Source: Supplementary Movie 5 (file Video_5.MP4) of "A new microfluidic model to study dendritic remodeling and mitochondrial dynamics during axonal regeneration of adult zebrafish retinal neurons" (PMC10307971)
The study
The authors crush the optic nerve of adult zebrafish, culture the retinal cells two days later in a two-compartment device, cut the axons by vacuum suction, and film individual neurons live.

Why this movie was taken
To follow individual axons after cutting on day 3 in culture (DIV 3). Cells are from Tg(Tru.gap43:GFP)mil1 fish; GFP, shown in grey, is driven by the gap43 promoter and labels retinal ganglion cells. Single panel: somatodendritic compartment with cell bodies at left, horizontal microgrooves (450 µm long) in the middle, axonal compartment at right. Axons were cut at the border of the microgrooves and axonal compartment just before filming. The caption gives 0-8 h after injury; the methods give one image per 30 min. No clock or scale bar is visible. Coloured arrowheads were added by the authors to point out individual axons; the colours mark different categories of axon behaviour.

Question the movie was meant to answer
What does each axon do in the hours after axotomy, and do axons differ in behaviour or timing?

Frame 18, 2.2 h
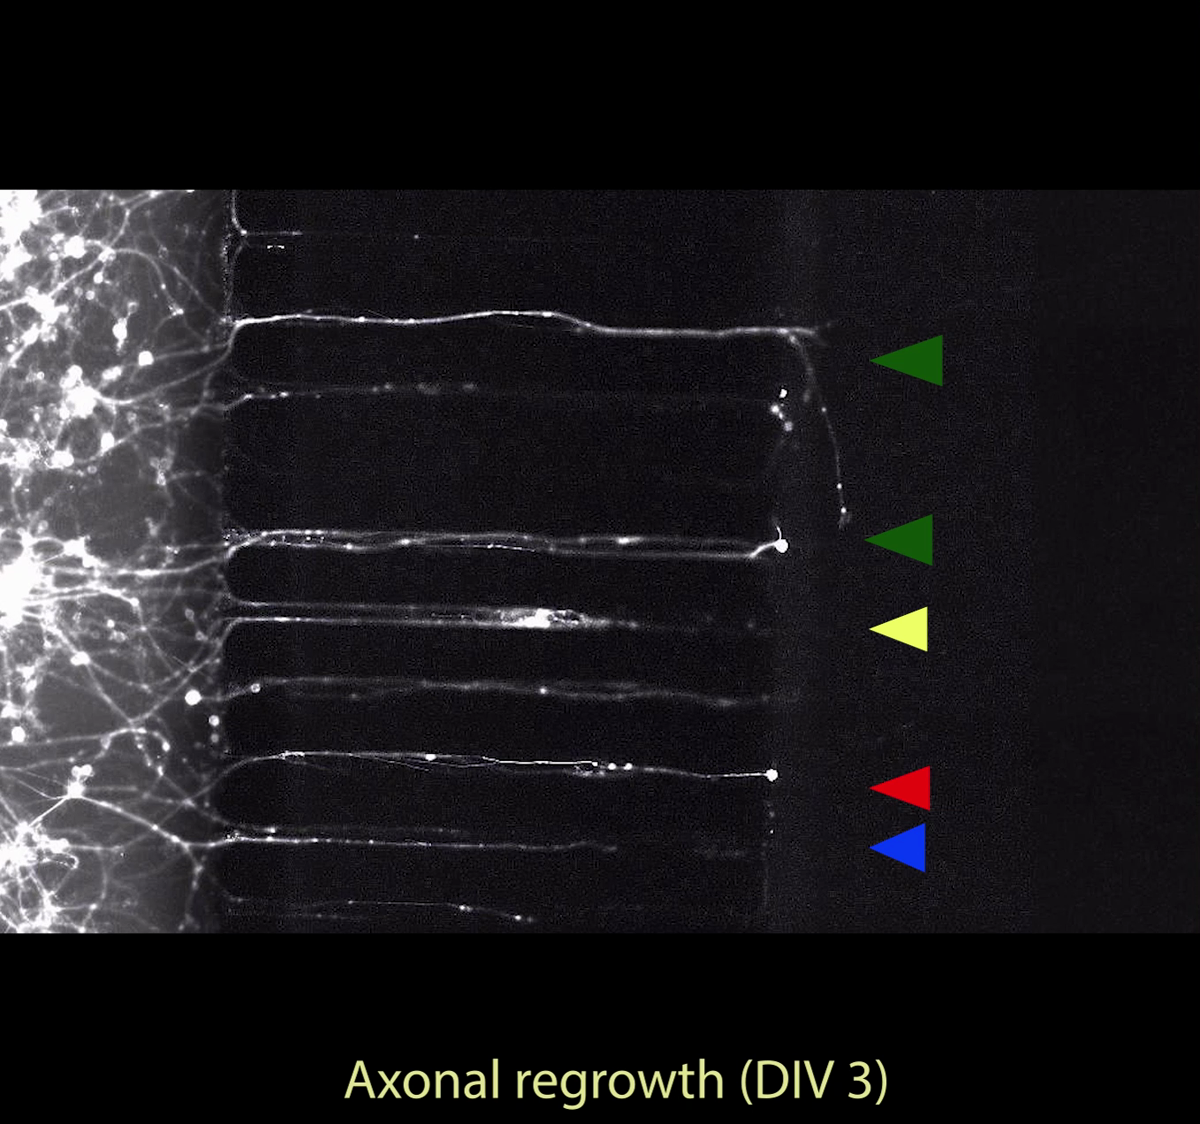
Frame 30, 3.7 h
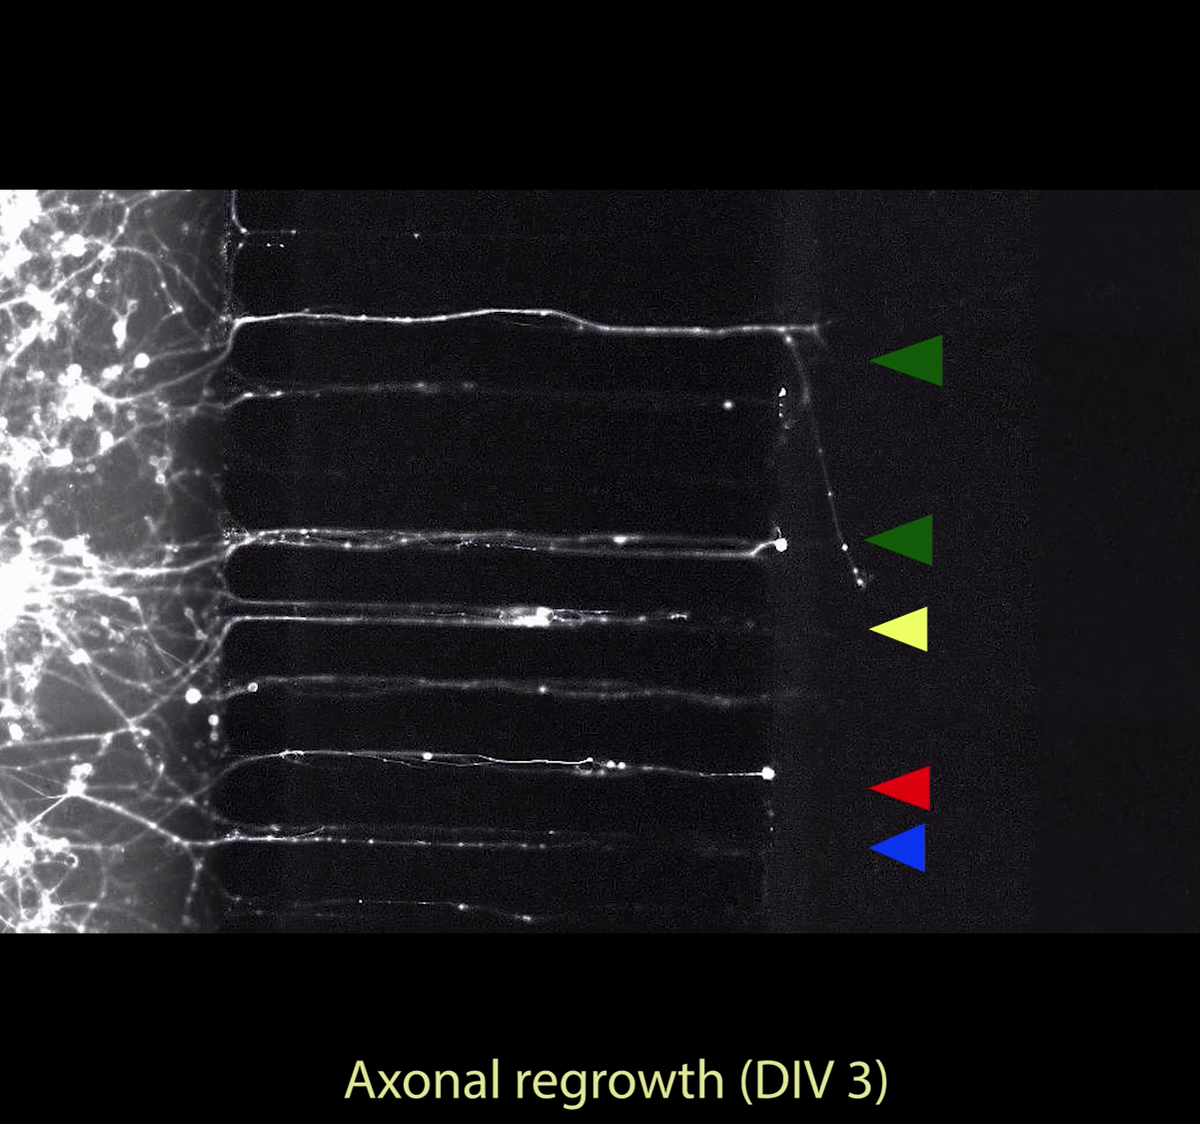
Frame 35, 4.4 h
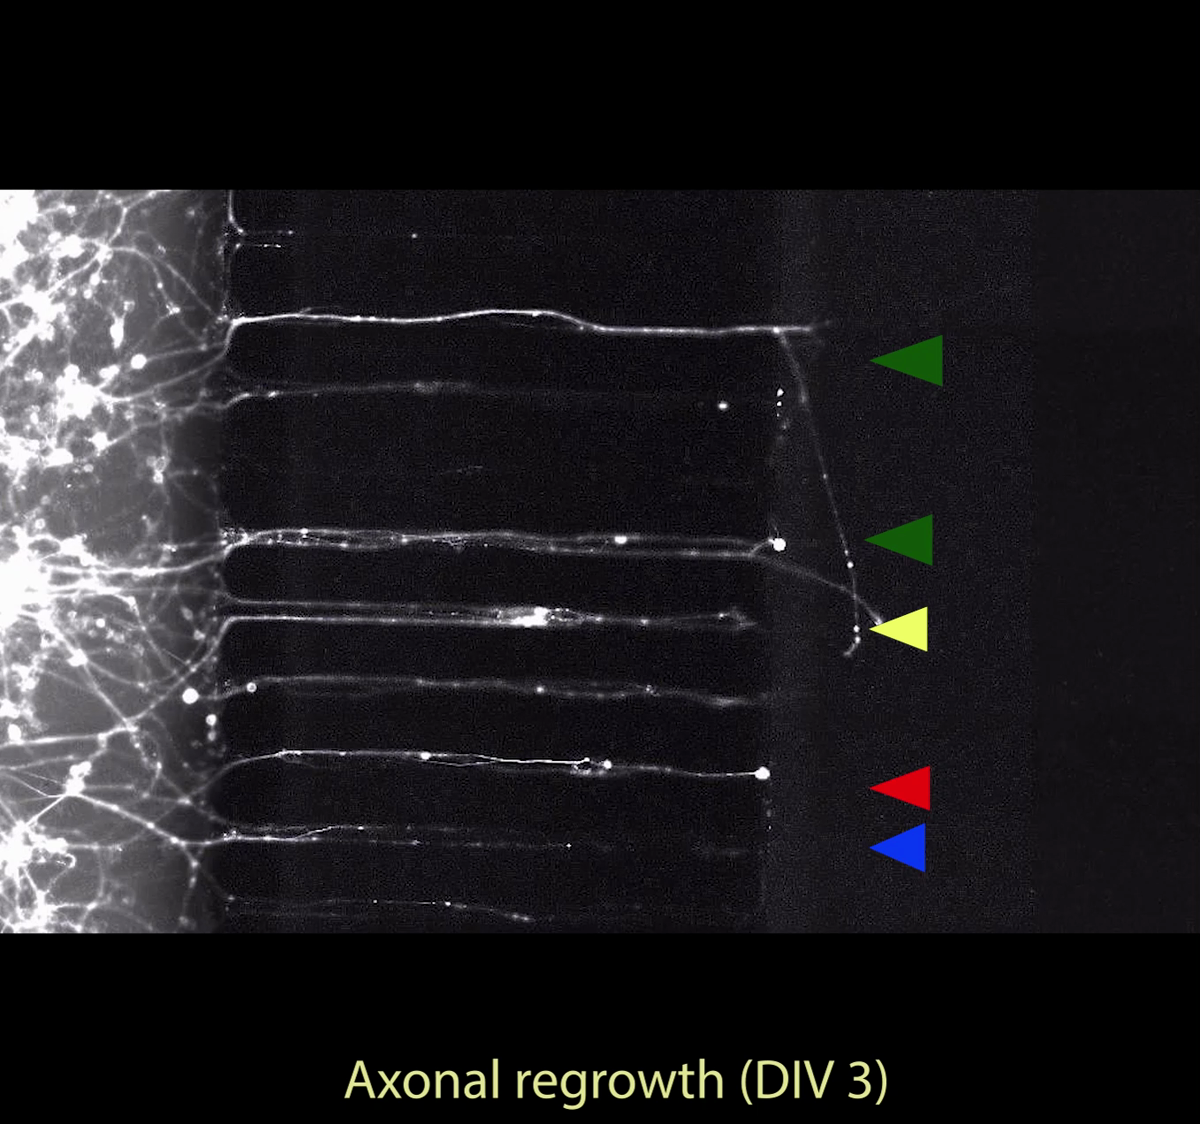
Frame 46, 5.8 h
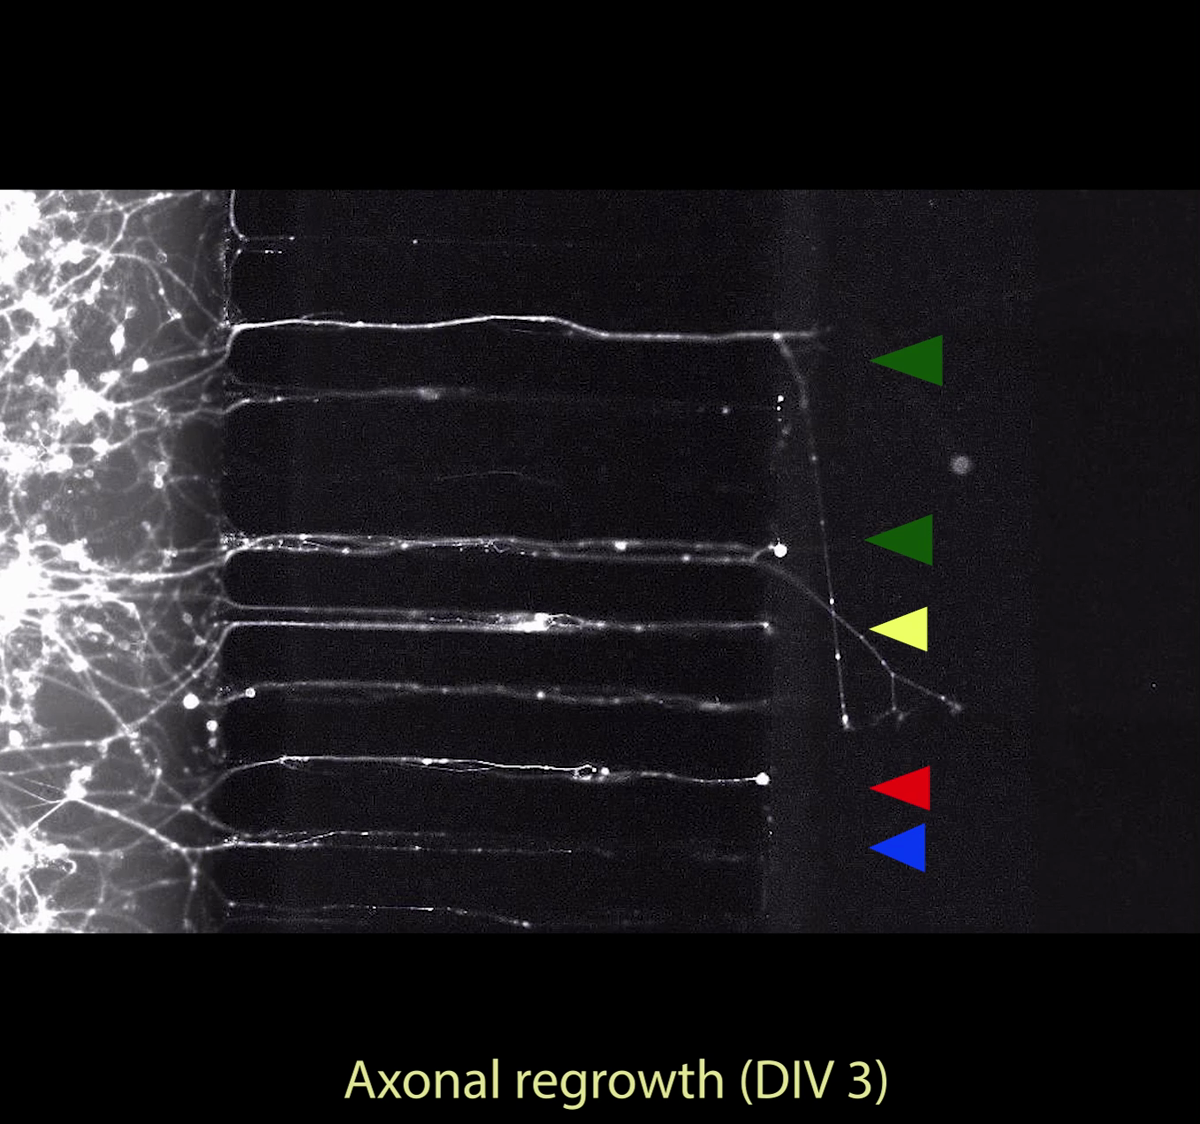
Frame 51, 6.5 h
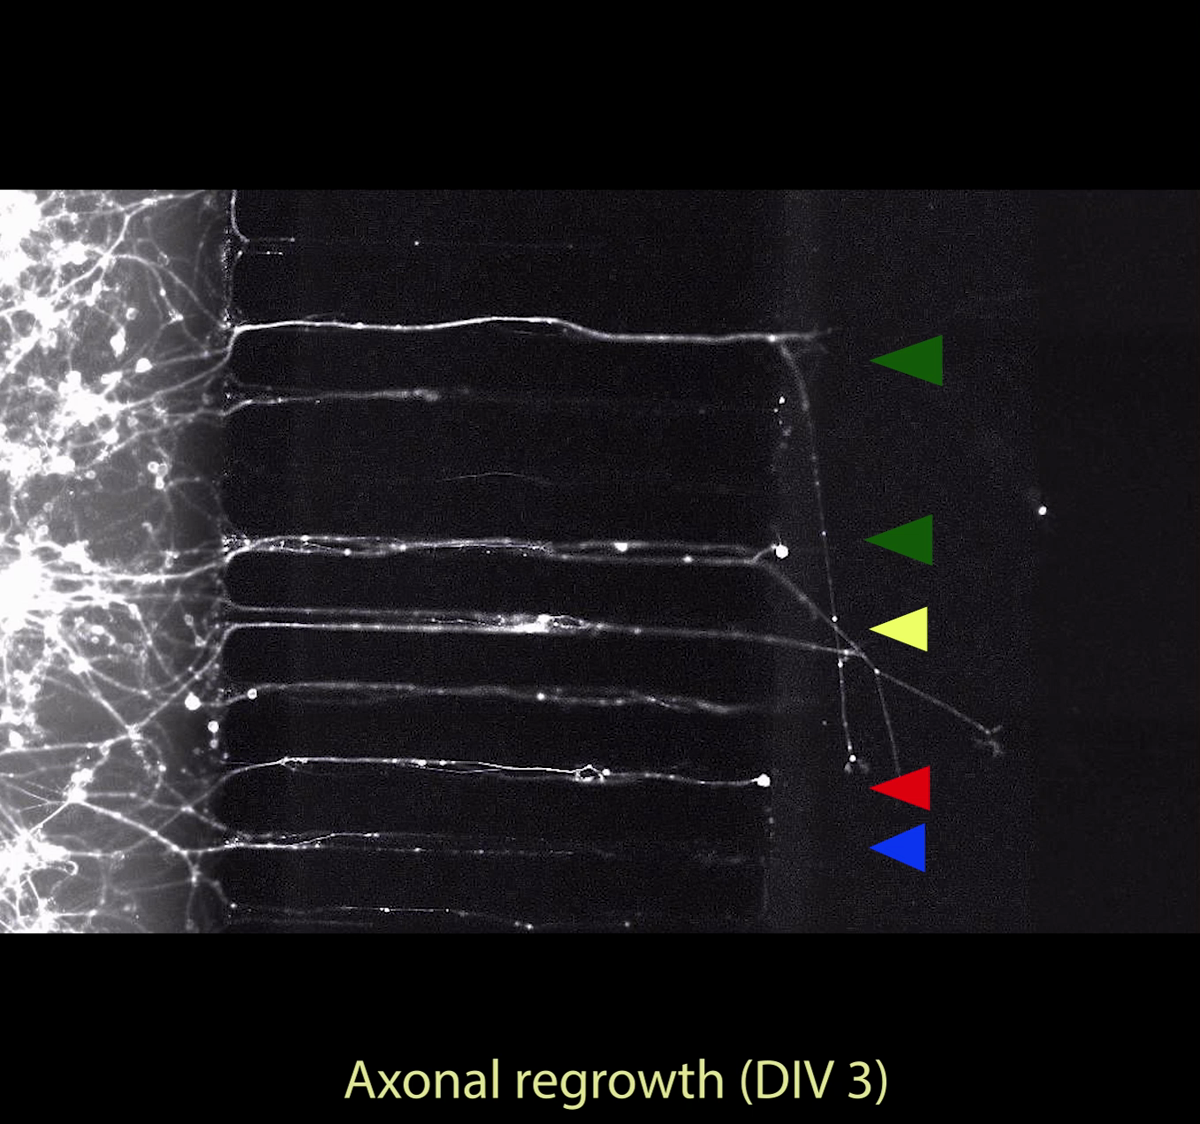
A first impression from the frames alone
All axons that grow out veer to the same side, to the right of their direction of travel. Frames: the uppermost axon turns almost 90 degrees along the border, its tip hooking further the same way at 4.4 h. The second axon leaves its groove obliquely to the same side and puts its side branch there, and the yellow-marked axon also drifts that way. No long process grows to the opposite side, although that floor is open. Established knowledge: clockwise neurite growth has been described for goldfish retinal explants, and rotating growth-cone filopodia bias turning in other neurons. Inference: adult zebrafish ganglion cell axons may show an intrinsic turning bias once the groove walls stop confining them. Against it: there are only three axons, the short straight branch of the uppermost axon does not turn, the second axon's side branch bends back slightly at 8.0 h, and residual flow, a gradient or image mirroring could act on all of them.

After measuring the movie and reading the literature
Regrowing fish axons lean one way after exit
In this movie all three zebrafish retinal axons that grow out of their grooves head towards the same side, but they then run nearly straight rather than curving, and axons in other movies and figures of the paper go both ways.

The tests that would show a cause (many devices, known image reflection, balanced flow, cytoskeletal inhibitors) cannot be run here, so what follows is about direction, not mechanism.

After an axon is cut at the mouth of its groove, its new process must choose a way across an open floor. The first reader saw all outgrowing axons choose one side and suggested an inborn right-turning habit.

The shared side is real: 3 of 3 axons, in one field. The movie holds only eight distinct images, with drift of a few pixels. On the last image the uppermost, second and yellow axons lie 83, 36 and 16 degrees to the right of the groove axis; the second axon's branch also points right. But 'veer' overstates it. On the floor their headings change by +16, -15, -6 and -13 degrees, so 0 of 4 processes turn by more than 20 degrees and three ease left. The same measurement finds arcs over 100 degrees in other movies. The uppermost process is already bent at the first image, with a strand lying down the border, though it bends further by frame 18. Faint static lines run to the other side; that they are earlier processes is inference.

Other movies give no single rule. In uncut cultures (Movie 4) 4 of 4 axons exit right, one through a wide clockwise arc. In Movie 1 the new axon goes left; in Movie 2 both processes first go left and the longer then bends right; in Movie 7 one axon swings left and two right. Of 10 processes outside the main movie, six turn clockwise, two counter-clockwise and two neither: not significant, and not independent.

Figures of the paper, judged by eye, are also mixed. Fig 4 shows four right-going arcs and Fig 6 many before injury, but Fig 5 contains plain left exits and a leftward U-turn. The text I read does not analyse side. It says that aspiration can push axons aside instead of cutting them, and the channel is emptied from its two ends just before filming. That could set the uppermost axon's heading, but not that of the yellow axon, which arrived later, nor the uncut axons of Movie 4.

The nearest paper opened shows hippocampal neurites curving clockwise through rotating filopodia and cites clockwise growth from retinal explants in 1977. A weak version in adult zebrafish axons remains possible, and Movie 4 is better evidence for it than this movie. I think it more likely that three neighbours share a direction through stump pose, edge or chance, or through a cue across the field.

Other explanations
1. Intrinsic clockwise growth, about 15%. For: Movie 4 chords +84, +55, +38, +58°, net turns +117, +36, -3, +24°; four right-going arcs in Fig 4 DIV 3; of 10 processes traced outside Movie 5, 6 turn clockwise by over 20°, 2 counter-clockwise, 2 neither. Against: 6 versus 2 is not significant (two-sided sign test p about 0.29), processes in a field are not independent and Movie 2's two belong to one axon; Movie 7's longest axon turns -59° and Movie 1's -22°; Movie 5 itself gives 0 of 4 turning over 20° either way; Fig 5 has clear left exits and a leftward U-turn. Image reflection is not stated.
2. Residual flow or gradient along the channel, about 25%. For: a channel with two wells, emptied and refilled just before filming; one side for whole fields in Movies 4 and 5; a bright body lies lower and further right at frame 51 than at frame 46, but its identity is unknown and it is one case. Against: the intended hydrostatic and laminin gradients run along the grooves; no flow was measured.
3. Following each other, about 5%: the processes cross near x 840-880, y 620-670 but do not bundle.
4. Drift or repeated frames: excluded as the cause.

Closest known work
PMC5736583 (Tamada and Igarashi 2017, opened, passages) is nearest: hippocampal neurites grow clockwise on flat substrate, measured by signed curvature, driven by right-screw rotation of filopodia; it cites Heacock and Agranoff 1977, 'Clockwise growth of neurites from retinal explants', and Tamada 2010 (neither opened). Same: right-hand bias on a flat floor. Differs: sustained curvature in many neurites there; here exit angle only, 3 axons, no sustained curvature. What would be left as new is only single adult zebrafish axons in a device, and that is not shown. PMC11497309 (2024, opened, passages): axons follow PDMS edges and avoid sharp turns; no handedness found. PMC6728047 (abstract only): neighbouring chick explants show co-oriented asymmetric outgrowth of unknown cause. PMC10307971 (source, opened): aspiration can push axons aside.

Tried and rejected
Drift or spliced frames as the cause: too small. Sustained clockwise turning in this movie: 0 of 4 processes over 20°; the same measure finds +117° in Movie 4, +104° and -59° in Movie 7, so it is not blind. A universal rightward exit: rejected by Movies 1 and 2 and Fig 5. Not attempted: a full count in Figs 5 and 6 (low resolution, overlap), so figure statements are by eye. Movie 6 shows no useful exits; Movie 3 was not opened (cell movement, no grooves).

